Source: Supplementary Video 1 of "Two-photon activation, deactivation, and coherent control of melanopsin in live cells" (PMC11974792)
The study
The authors use ultrashort near-infrared laser pulses to test whether melanopsin, the photopigment of intrinsically photosensitive retinal ganglion cells (ipRGCs), can be controlled by two-photon absorption, in transfected HEK293T cells and in isolated mouse retina, with calcium as the readout.

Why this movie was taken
It belongs to the retina experiments. Retinae from adult mice whose ipRGCs express GFP were bulk-loaded with the calcium dye Calbryte-590 (brighter when calcium rises), shown here in grey. GFP, used to find the ipRGCs, is not shown. Retinae were kept in 9-cis retinal, normally with synaptic blockers against rod and cone input. One raster-scanned near-infrared beam both stimulates and images, so stimulation runs throughout imaging. Two fields are side by side; white arrows presumably mark the ipRGCs of interest. About 1.63 frames per second; the clock runs 00:00 to 01:00 (min:s). Supplementary videos were denoised by a neural network. Scale bar 50 µm.

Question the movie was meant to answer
Does calcium signal change over time in the arrowed cells under near-infrared scanning, and how do they compare with surrounding cells and tissue?

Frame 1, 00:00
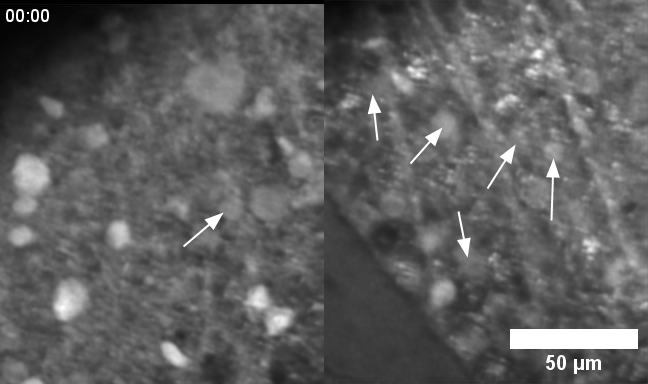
These are living mouse retinae, filmed at what is probably the ganglion cell layer: rounded cell bodies sit in fine neuropil, and the streaks crossing the five-arrow field are probably axon bundles heading for the optic nerve. A few ganglion cells, the ipRGCs, make melanopsin and so sense light themselves. In other work, activated melanopsin drives Gq and phospholipase C, which in many ipRGCs opens TRPC channels; the cell depolarizes and calcium enters, mostly through L-type voltage-gated channels in isolated cells (PMC3146487). This cascade is slow to start and long-lasting. Here 9-cis retinal supplies chromophore, and synaptic blockers, if present, remove rod and cone drive. The test is whether paired near-infrared photons can activate the pigment, with Calbryte-590 reporting the calcium.

This first frame cannot be taken as rest, because the beam that makes the image is also the stimulus and the cells may have been lit earlier, when they were found by their GFP. Of the arrowed cells, presumably ipRGCs, two in the five-arrow field stand clearly above the neuropil, most others only modestly, and the uppermost barely. Several unmarked cells are much brighter. That could mean high calcium, injury from dissection, or heavier dye loading, so brightness alone cannot identify a light response. Only a change within each cell, set against its neighbours, can.

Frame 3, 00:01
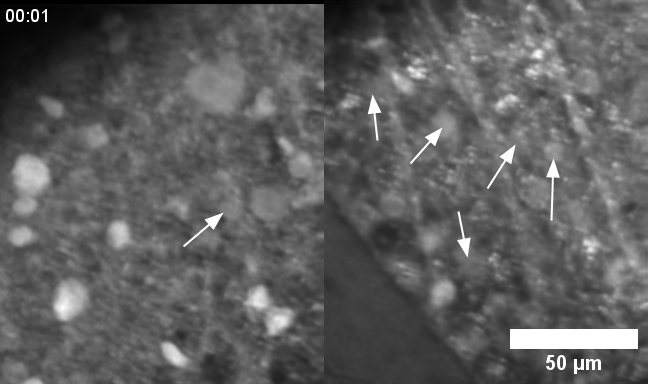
The arrowed cells, presumably ipRGCs, are already losing calcium signal: over the first second or so of scanning each soma dims by about 1.5–4%, while the unmarked bright cells and the neuropil change by about half a percent or less. The step is too small to catch at a glance, but it falls on the marked cells. The simplest calcium reading is that they started the movie above rest and are now clearing calcium. In other work, dim-flash responses of M1 ipRGCs peak about 6 s after the flash at room temperature and peak sooner with brighter flashes (PMC8648817). A fall this early would therefore mean that any activation came before the first frame or very early in scanning. Another reading is that GFP, which only these cells should contain, leaks into the dye channel and bleaches.

The quiet surroundings matter too. Scanning has not set off a field-wide calcium rise, as strong rod and cone drive or immediate laser injury might. This fits effective synaptic blockade but cannot prove it, since brief or small transients could be missed at this frame rate and after denoising.

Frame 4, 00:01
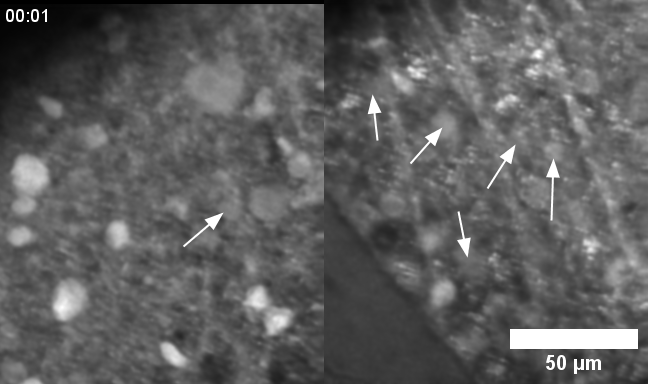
The arrowed cells, presumably ipRGCs, keep dimming through this scan, most of them by a further 1–2% in about 0.6 s, so their Calbryte-590 signal is running down and not building up. Five of the six are now about 4–6% below the first frame; the uppermost has lost only about 2%. Pumps and exchangers removing calcium would produce this, and so would bleaching of GFP if some of its light reaches the dye channel. A loss this brief cannot separate the two.

The unmarked bright somata keep their brightness, and one keeps the same uneven distribution of signal inside the cell. Ongoing calcium transients would probably make them vary from scan to scan, so this steadiness fits lasting differences in dye loading or a sustained high calcium level better. Their stability also makes them a useful internal reference: a change confined to the arrowed cells is hard to blame on laser power or on focus across the field.

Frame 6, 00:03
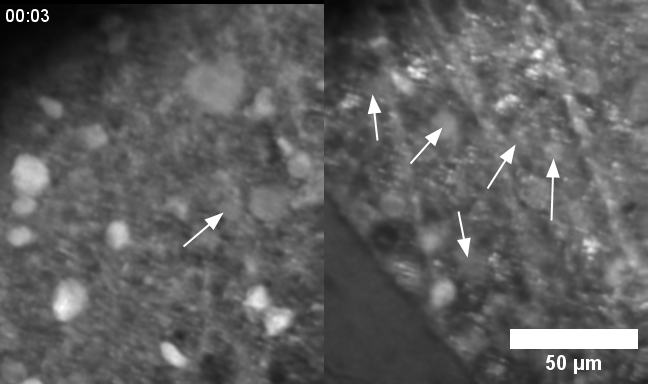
The arrowed cells, presumably ipRGCs, continue to lose signal three seconds into scanning. Five of the six are now about 5–8% below their first frame and the uppermost about 2%, while the bright unmarked cells and the neuropil stay within about 1%. No soma shows a rise. Because the dimming is limited to the marked cells, bleaching of Calbryte-590, laser power and a general shift of focus are poor explanations.

If the signal is calcium, its direction says that entry into these cells is now smaller than removal even though near-infrared scanning goes on. That would happen if an earlier, stronger activation were wearing off, or if the cells were adapting to the scan itself; in other work, ipRGCs lose sensitivity under continuous light (PMC4467020). The beam also crosses each soma for only a small part of every scan and activates pigment mainly in the focal plane, so it may simply be too weak to hold up a response that began before. The unmarked cells give no sign of early laser injury.

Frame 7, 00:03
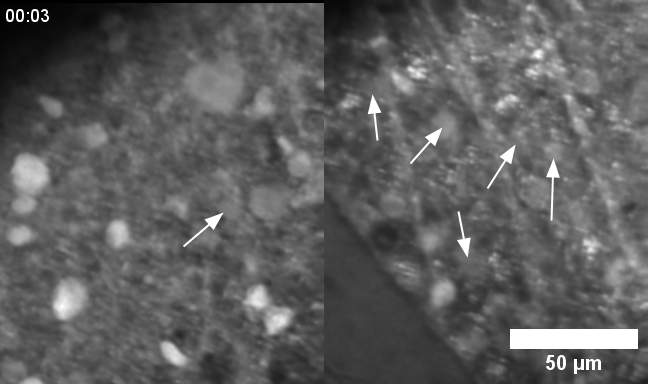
The arrowed cells, presumably ipRGCs, lose roughly another 1% in this one scan of about 0.6 s. Single neighbours wander by nearly as much from scan to scan, so the step alone means little, but all six marked cells move down together, and most now stand about 6–9% below the first frame. The decline carries on smoothly without a rise in any of them.

Somatic calcium reflects a balance between entry through channels and removal by pumps, exchangers and buffers. A fall therefore does not require the melanopsin current to be absent: a smaller but continuing current could feed in calcium more slowly than it is cleared. Bleaching of any GFP light that reaches the dye channel would also give a smooth decline and is not excluded. The constant signal and intact outlines of the unmarked bright cells still give no sign of laser injury.

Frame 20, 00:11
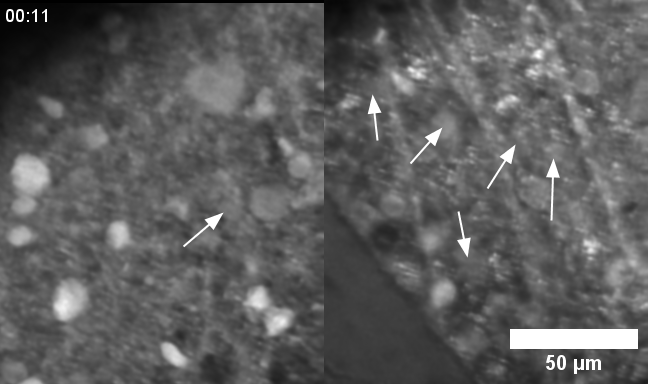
The arrowed cells, presumably ipRGCs, now show a clear, selective fall in Calbryte-590 signal: after about 11 s of scanning five of the six are 10–14% below their first frame and the uppermost about 6%. Over the same time the large bright cells stay within about 1% and the neuropil loses about 2–3%. The dimming fills each soma, as loss of signal from inside a cell should, and in most of the cells it is slowing, like a relaxation. This fits calcium settling after an earlier rise, through decay or adaptation of the melanopsin response. Strong drive is another possibility, because M1 ipRGCs can enter depolarization block and stop spiking (PMC8134526). Bleaching of leaked GFP light would look similar.

One other change is mechanical. A small bright body, roughly 7 µm long, near the uppermost arrowed cell has swung from lying sideways to nearly upright over several seconds, while its neighbours stay in place. Microglial processes usually move over tens of seconds to minutes, so this is more likely a loosely held cell or fragment pivoting passively than a crawling cell, and it should not be read as a calcium response.

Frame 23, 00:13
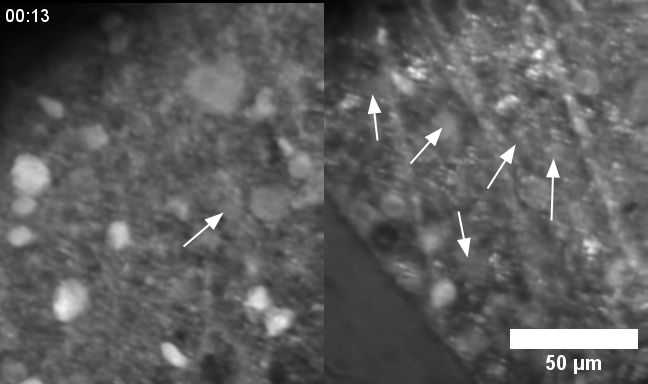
The arrowed cells, presumably ipRGCs, dim a little further by 13 s, by about 0.5–2% in this interval, and the fall is clearly slower than in the first seconds. Neighbouring somata and axon bundles keep their positions to within a fraction of a micrometre, so the marked cells have not slid sideways out of view. A decline that starts fast and then slows fits calcium approaching a new balance after a larger early entry. It also fits bleaching of a limited pool of GFP, if GFP light contributes here, and the time course alone cannot decide.

The small bright body near the uppermost arrowed cell keeps turning, now through upright, with its size and brightness little changed and with hardly any travel. Turning on the spot in otherwise still tissue supports the earlier reading of a loosely tethered cell or fragment, probably nudged by bath flow, though active movement is not excluded.

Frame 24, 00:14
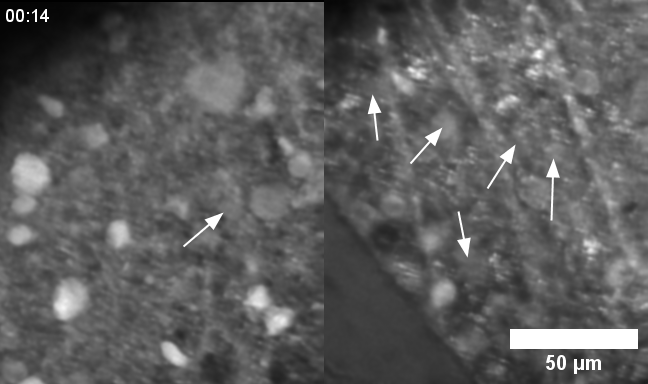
The retina did not visibly change over this scan: about 14 s into stimulation the arrowed cells, presumably ipRGCs, hold the reduced signal they had reached, within about half a percent. They are 7–15% below the first frame, so this is a slowing decline and not an untouched baseline, and no cell has risen. The unmarked bright somata keep both their overall signal and their internal pattern, including the cell with one brighter side. That again favours stable dye loading or sustained high calcium over ongoing transients, and it shows no swelling or blebbing that would suggest laser injury.

The small body near the uppermost arrowed cell now holds its upright position, with no clear further turn since the last scan. A pause like this fits a tethered cell or fragment that has settled, but one interval is too short to tell passive turning from slow or intermittent active movement.

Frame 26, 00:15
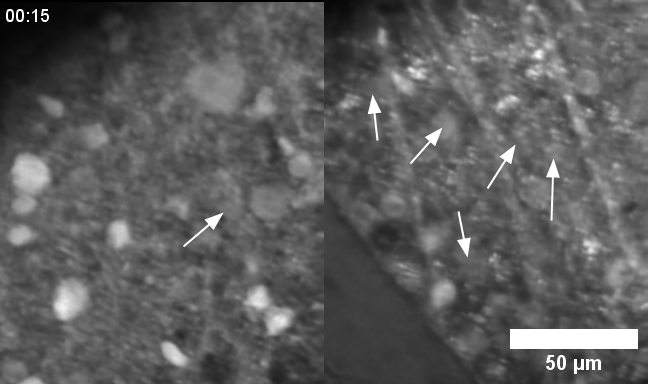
The arrowed cells, presumably ipRGCs, lose up to about 1% more by 15 s and now stand 8–16% below their first frame, while the large unmarked somata remain within about 2% of theirs and keep their internal pattern. Calbryte-590 therefore reports no new calcium entry, but it does report a difference between the marked cells and their neighbours.

Because the imaging beam is also the stimulus, this retina has no true dark baseline. In other ipRGC work, the light used to find labelled cells was suspected of leaving some adaptation even after about 30 min of darkness (PMC8648817). If these cells were lit while being located by their GFP, or scanned shortly before the clock started, they would enter the movie with raised calcium and a partly adapted cascade, and would then decline much as seen. This is still a guess, since the rise itself is not in the movie.

The small body near the uppermost arrowed cell stays upright, which extends its pause and fits passive settling a little better.

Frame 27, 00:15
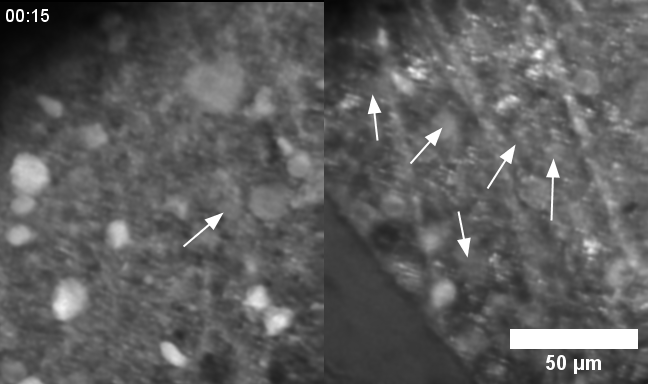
The arrowed cells, presumably ipRGCs, hold steady over this single scan, staying well below their starting signal about 15 s into stimulation, with no rise in any of them. The unmarked somata also keep their brightness, their spacing and their internal pattern.

That constancy bears on the cause of the marked cells' decline. The large bright cells have lost at most about 2% since the first frame and the neuropil about 3%, so scanning is bleaching Calbryte-590 very little, and dye bleaching alone cannot explain losses of roughly 9–16% in the arrowed cells. What remains is something those cells have and their neighbours lack: a calcium level coming down from a melanopsin response, or GFP whose leaked light is bleaching.

The small body near the uppermost arrowed cell is still upright and in place. Its lower end looks slightly broader, but the difference is too small to call a change of shape or renewed turning.

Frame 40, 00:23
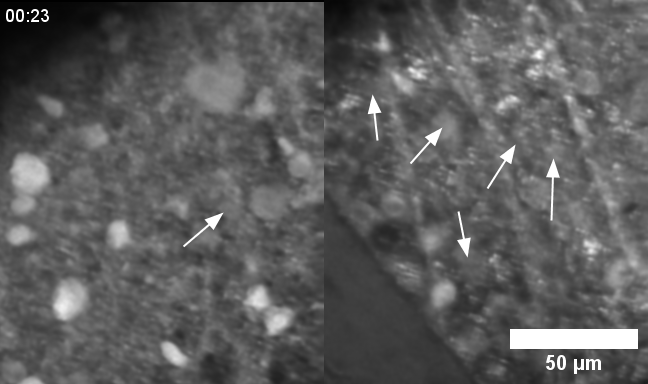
The arrowed cells, presumably ipRGCs, keep drifting down, but much more slowly: over eight more seconds of scanning they lose about 1–3%, and at 23 s they stand 10–19% below their first frame. The large unmarked cells and the neuropil change less, and none of the six rises. Most of the marked cells' signal loss so far therefore came in the first ten seconds or so, which fits relaxation from an early, higher calcium level better than a steady leak of dye, although GFP bleaching could also slow in this way.

The small body near the uppermost arrowed cell has changed form. It was a narrow upright rod, and it now has a broad base with a lobe to one side and a tapered upper end, while staying nearly in place. The slight broadening noted at 15 s was probably the start of this. A rigid rod pivoting in the plane would not gain a lobe, so my earlier passive-turning reading is weakened. It may be a motile cell, perhaps an immune cell, extending a protrusion, or an irregular fragment tilting through the thin optical section. Its change of form is not evidence of a calcium response.

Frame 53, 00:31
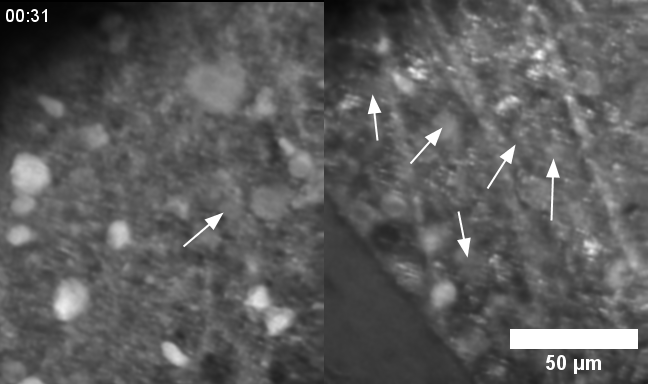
The arrowed cells, presumably ipRGCs, are close to a plateau as the movie passes its halfway point: over these eight seconds they lose between nothing and about 2%, no faster than some of their neighbours, and at about 31 s they remain roughly 10–21% below their first frame. The early loss has not been recovered, and none of them has built up a slow rise. In other work, ipRGCs sum light over many seconds, so continued scanning is either too weak to add calcium at this stage or acts on cells that have already adapted. Neither requires the pigment to have been silent from the start.

The small body near the uppermost arrowed cell loses its tapered upper end and becomes a compact, dimmer blob in the same place. Neighbouring cells largely keep their brightness and outlines, so the change belongs to this body and not to the laser or focus. It may be a cell withdrawing a protrusion, or an elongated cell or fragment tipping so that part leaves the thin optical section. The dimming fits tipping somewhat better, and need not mean that its calcium fell.

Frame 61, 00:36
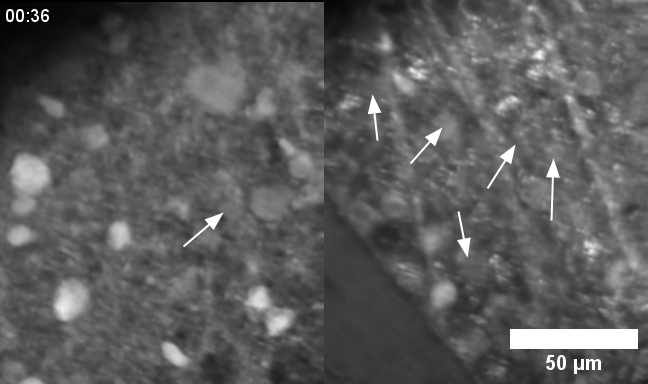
An unmarked cell in the single-arrow field now takes up calcium, or appears to: about 35 µm from the arrowed cell, a faint, soma-sized patch starts to brighten at about 34 s and gains roughly 14% within three to four seconds, being brightest at 36 s, while the bright cells close to it hold steady. A quick rise confined to one soma fits calcium entry better than a change in laser power. Its cause is unknown: spontaneous firing, residual synaptic or gap-junction input, direct laser effects, or an ipRGC with undetected GFP are all possible. It is therefore not evidence for melanopsin, but it shows that the dye and the imaging can reveal a modest calcium rise in one faint cell.

The arrowed cells, presumably ipRGCs, show nothing like it; each stays within about 1.5% of its level at 31 s, still well below where it began.

The small body near the uppermost arrowed cell brightens again and regains an upward lobe, giving it a hooked outline. Its dimming at 31 s was therefore reversible. Repeated tilting through the optical section or renewed protrusion could explain this, but lasting loss of material could not.

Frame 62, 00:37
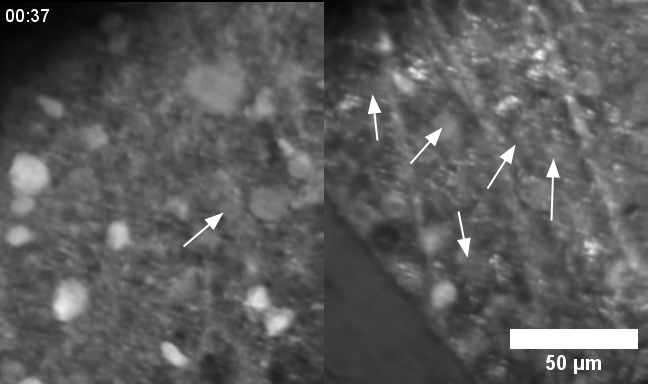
The retina holds its state over this single scan: the arrowed cells, presumably ipRGCs, stay within about 1% of their last level, still reduced from the start of the movie, and none rises. The strongly loaded unmarked somata also keep their brightness and internal pattern, with no sign of a shared change in laser power or focus.

The faint unmarked patch in the single-arrow field has stopped rising and is about 2% lower than a scan ago, so at 37 s its brightening has peaked. If this was calcium entry, entry has probably dropped and clearance has begun to overtake it, although one scan is too short to be sure. Nor has a wave of brightening spread to its neighbours, so there is still no sign of field-wide excitation or injury.

The small body near the uppermost arrowed cell keeps its upward lobe, with a slightly softer hook. That is too small a change to decide between tilting and active protrusion.

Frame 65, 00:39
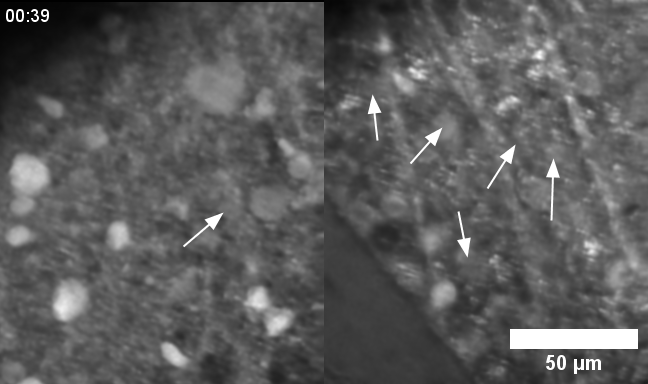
The arrowed cells, presumably ipRGCs, stay on their lowered plateau through 39 s: all change by half a percent or less over these scans, so Calbryte-590 reports neither new calcium entry nor a further marked loss. The unmarked somata hold steady too, and the paired structure near the single arrowed cell, a round soma with a short bright projection, keeps its shape and brightness. Continued scanning is therefore causing no visible swelling or calcium overload, although milder stress would not show.

The faint unmarked patch that brightened at about 34 s is easing slowly and has lost about a fifth of its rise since its peak. No neighbour joins it, so any calcium change there remains local.

The small body near the uppermost arrowed cell becomes slightly rounder as its upward lobe blunts, while its base stays anchored. This continues the softening seen at 37 s and could be slow withdrawal of a protrusion or a slight tilt out of the optical section. It remains too small a change to choose between them.

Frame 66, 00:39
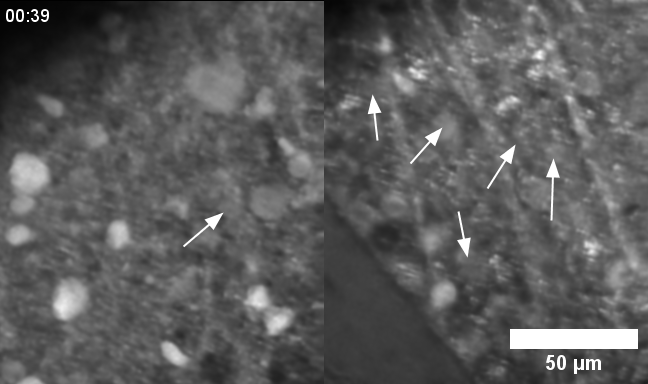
The retina barely changed over this single scan of about 0.6 s. The arrowed cells, presumably ipRGCs, are level to within a fraction of a percent on their lowered plateau, with no calcium rise at 39 s. The strongly loaded unmarked somata keep their brightness and outlines, including the cell with one brighter side.

The faint unmarked patch in the single-arrow field continues to fade and has now lost about a third of its rise, some three seconds after its peak. A quick rise followed by a slower fall is the usual shape of a somatic calcium transient, in which entry stops and buffers and pumps then clear the ion. A cell shifting into focus and settling back is less likely, because its neighbours stay steady, but it is not excluded.

The small body near the uppermost arrowed cell stays in place, and the slight difference in its upper lobe is within scan-to-scan variation, so the slow withdrawal suggested in the last note gains no support here.

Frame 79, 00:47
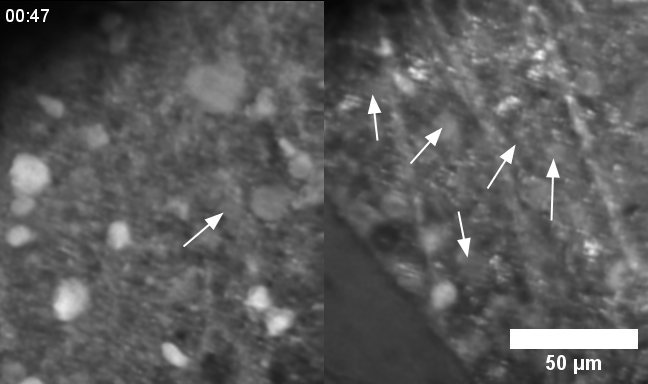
The uppermost arrowed cell, presumably an ipRGC, partly recovers: from about 41 s its soma brightens by roughly 5% over five or six seconds and levels off by 47 s, while the other five stay flat or lose up to about 2%. This is the first rise in a marked cell. Bleaching cannot run backwards, so at least this change is not bleaching of dye or GFP. A bout of firing that lets calcium in is a good candidate. A small local shift into focus is possible too, as the cell lies in a thin dim zone near the moving body. That only one of six rises, 40 s into constant scanning, fits intermittent activity in one cell better than a shared light response, although ipRGC subtypes do differ in sensitivity.

The faint unmarked patch in the single-arrow field has fallen further and levelled off, keeping about half of its rise.

The small body regains a distinct side lobe beneath its upward lobe, much like its form at 23 s, so the blunting seen at 39 s did not continue. Returning to an earlier outline without travelling far fits a tethered, irregular body rocking through the optical section, though repeated protrusion remains possible.

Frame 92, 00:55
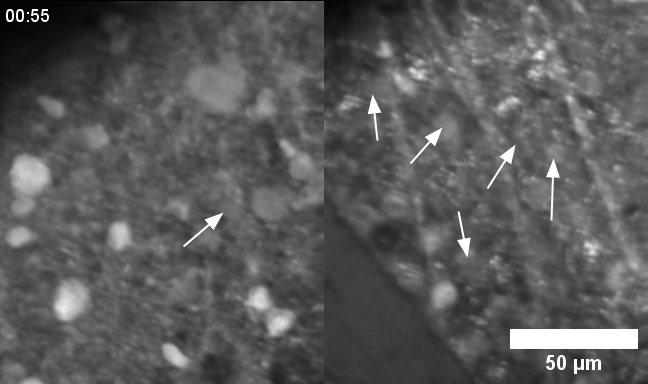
A second arrowed cell, presumably an ipRGC, starts to regain signal: the soma at the far end of the arrowed row, toward the axon bundles, turns upward at about 52 s and is nearly 3% above its lowest level by 55 s. The uppermost cell is meanwhile giving back part of its earlier gain, and the remaining marked cells are flat or slightly lower. Rises that come at different times in different cells suggest each cell's own calcium entry, perhaps intermittent spiking, and not a common effect of the laser, focus or dye. The strongly loaded neighbours keep their brightness and outlines, so nearly a minute of scanning has caused no visible injury.

Dye loading remains a limit. In other work, adult ganglion cells often take up bath-applied ester dyes poorly, so these faint somata may hold little Calbryte-590 and a real calcium change would appear small.

The small body near the uppermost arrowed cell draws in its side lobe and becomes a compact wedge, its base still in place. Lobes that come and go with little travel fit either rocking through the optical section or repeated protrusion, so the slight preference for rocking in my last note is not strengthened.

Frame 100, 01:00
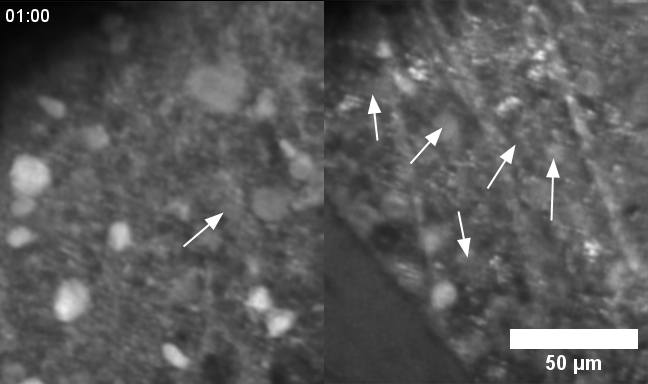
The arrowed cell near the axon bundles, presumably an ipRGC, keeps regaining calcium signal: it gains about 4% more over these last five seconds and ends about 7% above its lowest level. The recovery fills its soma while neighbours stay level, which points to calcium returning in that cell; bleaching of dye or GFP could not do this. The other five change by 1% or less. All six still end below their first frame, by about 9–26%, against about 1–3% for the large bright cells and 4–8% for neuropil.

Calbryte-590 therefore shows no shared rise from the first frame, but a selective early fall and two late, separate recoveries. The fall could be the tail of a melanopsin response that began before or just as filming started, or partly GFP bleaching. A recording that begins in darkness, with a GFP-only control and a later visible-light flash to the same cells, would separate these.

The small body near the uppermost arrowed cell stays in place, its wedge only slightly rounder, leaving rocking and active protrusion unresolved. Steady outlines elsewhere still give no sign of gross laser injury.

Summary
IpRGCs detect light with melanopsin. In other work, melanopsin activates Gq and phospholipase C, which in many ipRGCs open TRPC channels, so depolarization lets calcium enter. Here the near-infrared beam both stimulates and images, and Calbryte-590 reports calcium. At 00:00 the arrowed cells, presumably ipRGCs, were modestly bright, two of them clearly above the neuropil; some unmarked somata were much brighter. From the first scans the arrowed cells dimmed selectively. By 00:11 five of the six had lost 10–14% and the uppermost 6%, while large bright cells stayed within about 1% and neuropil lost 2–3%. The fall then slowed toward a plateau by about 00:31. Two arrowed cells partly recovered: the uppermost by about 5% at 00:41–00:47, and the one near the axon bundles by about 7% from 00:52 to the end. An unmarked cell in the single-arrow field rose about 14% at 00:34–00:36 and then decayed to about half of that. A small body near the uppermost arrowed cell turned upright by 00:13, then gained and lost lobes, shifting a few micrometres in all. No gross laser injury was seen.

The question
Calcium signal did change over time in the arrowed cells, but downward. None rose above its first frame, and all six ended 9–26% below it. Surrounding cells behaved differently: in the first 10 s, five of the arrowed cells showed the steepest soma-sized losses in either field. The uppermost cell fell faster than its surround early on but ended no lower relative to it.

The selective fall fits calcium coming down from a melanopsin response that began before or just as filming started, through adaptation or because the near-infrared drive was weaker than an earlier exposure. In other work, dim-flash ipRGC responses peak in about 6 s and decay over about 20 s at room temperature (PMC8648817), and two-photon imaging lasers are known to affect baseline activity in the retina (PMC11717361). The movie does not prove this. It contains no dark baseline and no rising phase, and bleaching of GFP light leaking into the dye channel could cause part of the fall, though not the two recoveries. Measured traces starting in darkness, a GFP-only control, a melanopsin-null or chromophore-free retina, and a later visible-light flash are needed.

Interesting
1. The selective early fall (00:00–00:11) marks the arrowed cells out from their neighbours. It may be decay or adaptation of a melanopsin response, depolarization block, or GFP bleaching. Confidence is high for the change and low to moderate for calcium as its main cause. Imaging the same cells without dye, and with dye in melanopsin-null mice, would test this.

2. The late recoveries in two arrowed cells, at different times, suggest separate calcium entry, perhaps intermittent firing. Confidence is moderate; a small local focal shift is possible. Tetrodotoxin and a second, calcium-insensitive dye would separate these.

3. The unmarked cell (from 00:34) has the fast rise and slower fall of a calcium transient. Confidence is moderate for calcium and low for its source: spontaneous firing, residual input, a laser effect, or an ipRGC with undetected GFP. Repeat trials with gap-junction blockers and melanopsin staining afterwards would help.

4. The small body (00:00–01:00) changes outline repeatedly while staying nearly in place. It could be an immune cell extending protrusions or a loose fragment rocking in the bath. Confidence is high for the change and low for the identity. Fast z-stacks with a microglial reporter, with bath flow on and off, would test this.

